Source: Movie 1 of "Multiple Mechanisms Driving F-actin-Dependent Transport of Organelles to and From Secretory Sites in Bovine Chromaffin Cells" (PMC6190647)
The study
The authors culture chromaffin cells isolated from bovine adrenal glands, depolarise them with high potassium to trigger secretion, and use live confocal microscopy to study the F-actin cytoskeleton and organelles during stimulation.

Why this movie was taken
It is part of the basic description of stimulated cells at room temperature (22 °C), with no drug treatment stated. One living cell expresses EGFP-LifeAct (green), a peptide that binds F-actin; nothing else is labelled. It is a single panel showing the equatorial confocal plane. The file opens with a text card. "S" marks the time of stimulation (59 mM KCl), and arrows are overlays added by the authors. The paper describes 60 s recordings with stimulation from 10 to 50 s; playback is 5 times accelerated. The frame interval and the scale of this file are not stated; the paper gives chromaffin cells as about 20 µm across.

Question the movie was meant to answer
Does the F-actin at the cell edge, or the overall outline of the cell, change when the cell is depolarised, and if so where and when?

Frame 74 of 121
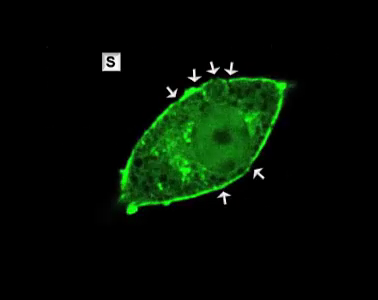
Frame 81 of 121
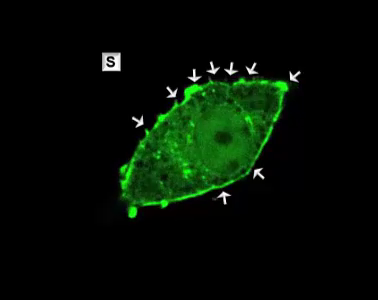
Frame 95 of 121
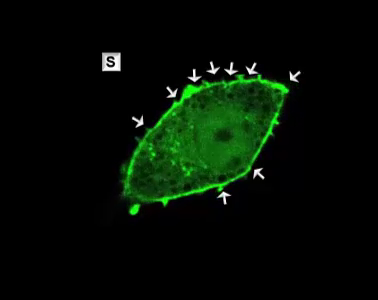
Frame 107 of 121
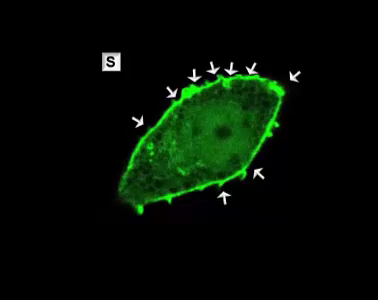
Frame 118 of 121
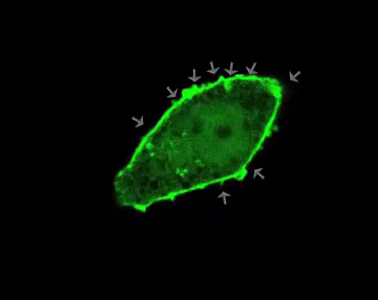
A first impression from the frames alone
One cortical site seems to pass from notch to outward spike to persistent inward F-actin pocket. Seen: the notch at the compartment margin (frames 73-79), a small outward spike (about 81-93) and the inward pocket (about 94-121) occupy nearly the same place along the edge, within what can be judged from contact sheets. Another early spike arises near the other compartment margin. The pocket outlasts 'S'. Inference: the compartment may leave hinge points of altered adhesion, curvature or actin nucleation that are reused, so an early deformation would set the site of a later infolding. In chromaffin cells, bulk membrane retrieval after strong stimulation is known, and actin is implicated, but no membrane marker is present here.

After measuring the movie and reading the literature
An early actin gap later fills with actin
At one site in one stimulated adrenal cell, a small break in the edge actin was later followed by a lasting inward plug of actin at almost the same spot, while the outward spike seen in between stood beside it and was probably not a stage of the same structure.

The test that the hinge idea most needs came out against it. Across the whole contour of this cell, early gaps in edge actin do not predict late inward actin (r=-0.11, p=0.10). With 23 gaps, about a third of random sites would lie as close to one as this pocket does. Many cells, a membrane label and dynamin inhibition are not available here.

What is seen is narrower: 1 site in 1 cell. Early in stimulation a rounded compartment appears at the upper edge, with F-actin walls running inward. At its far margin the cortex has a gap at x=228-231, found from frame 75 to about 94 except in frames 84-86 (pictures). From frame 94, F-actin accumulates just inside the edge at x=226-229. It rises from 1.0-1.3 to 1.7 times the flanking cytoplasm, and its inner boundary moves about 6 px deeper while the neighbouring cortex holds still. Gap and pocket are 2-3 px apart, perhaps 0.2-0.3 um, which this file cannot separate.

The spike probably does not belong to the chain. It starts about 3 px to one side, which alone would not separate it, but an outward stub, probably its remnant, stands beside the pocket to the end. Its tip lies on the original outline while the edge has withdrawn about 5 px, as a thin process left behind would. Two other spikes reach slightly beyond the old outline, so this is not a general rule.

The best explanation is modest and its mechanism is untested: a weakened margin leaves an actin-poor cleft, and a later cell-wide increase in cortical actin fills it. Chance neighbourhood is the main rival. Nucleolus contrast is steady, so gross defocus is unlikely, but a small oblique shift cannot be excluded.

The full chain repeats in 0 of 5 other movies. In Movie 2 a notch is followed by an inward wedge nearby, but inner actin was there before the notch and there is no spike. In Movie 3 the wedge precedes stimulation; Movies 4, 5 and 7 show no clear sequence. Nothing labels membrane, so 'pocket' means F-actin shape only.

The paper, the only one opened, reports expansions and retractions as averaged, transient events and links them to secretion. No passage read follows one site. Its Fig 1F, labelled 55 s, resembles frames 90-93, before the pocket, so timing relative to 'S' is uncertain. Other literature was seen as search abstracts only.

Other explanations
1. Chance neighbourhood on an edge crowded with events (about 25%). For: one gap per 21 px, about one third chance of being within 3 px, no cell-wide enrichment. Against: the gap is seen at this site almost up to the start of the pocket.

2. One marked hinge that sets the site of a later endocytic infolding, the first reader's idea (about 8%). For: notch and pocket coincide; the paper's Discussion links retractions to endocytosis. Against: no enrichment, 0 of 5 clean repeats, no membrane or dynamin evidence, spike stub coexisting with the pocket.

3. Focal shift bringing an oblique fold into the plane (about 10%). For: whole edge thickens, cell drifts, tips change shape. Against: steady nucleolus contrast; pocket much brighter than its flanks.

4. Codec or overlay artefact (under 2%): the arrows do not cover the pocket, and it is clear in arrow-free frame 121.

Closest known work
Nearest paper opened: PMC6190647 (source), the only one opened. Same: local expansions and retractions of this cortex. Left as new: one gap followed by an inward F-actin plug at one site of one cell.

Search abstracts only, not opened, so leads and not tests:
PMC8931529 (review): F-actin promotes endocytosis via pit formation in secretory cells.
PMC12526769: dynamin closes preformed and exocytosis-generated omega profiles in chromaffin cells.
PMC5532237: Dictyostelium blebs arise preferentially at concave sites.
PMC4632591: model in which cortex re-forms inside blebs and retracts them.
PMC8253594: cofilin-1 enriched at leader-bleb necks.
PMC4047038: calcium triggers both disruption of old cortex and new actin filaments in bovine chromaffin cells.
None of these abstracts describes a gap-to-plug succession at one site.

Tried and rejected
The first nucleolus tracker jumped to another dark spot and was replaced by a local tracker. The claim that all spikes are retraction fibres was not supported: tips near x=242 and x=258 reach y=74, about 2 px beyond the original outline, and y=74 is the top of the search window. Registered outer values of exactly 74 may be window or arrow contamination; the spike tip uses raw values. A pocket that only lags behind advancing neighbours was rejected, because its inner boundary advances while the flank is stable. Per-frame gap picks at x=219-221 or 232-234 lie near search-window ends or shifted arrow masks and were not used. Enrichment of late inner peaks at early gaps was tested and not found. The first script failed on an import.

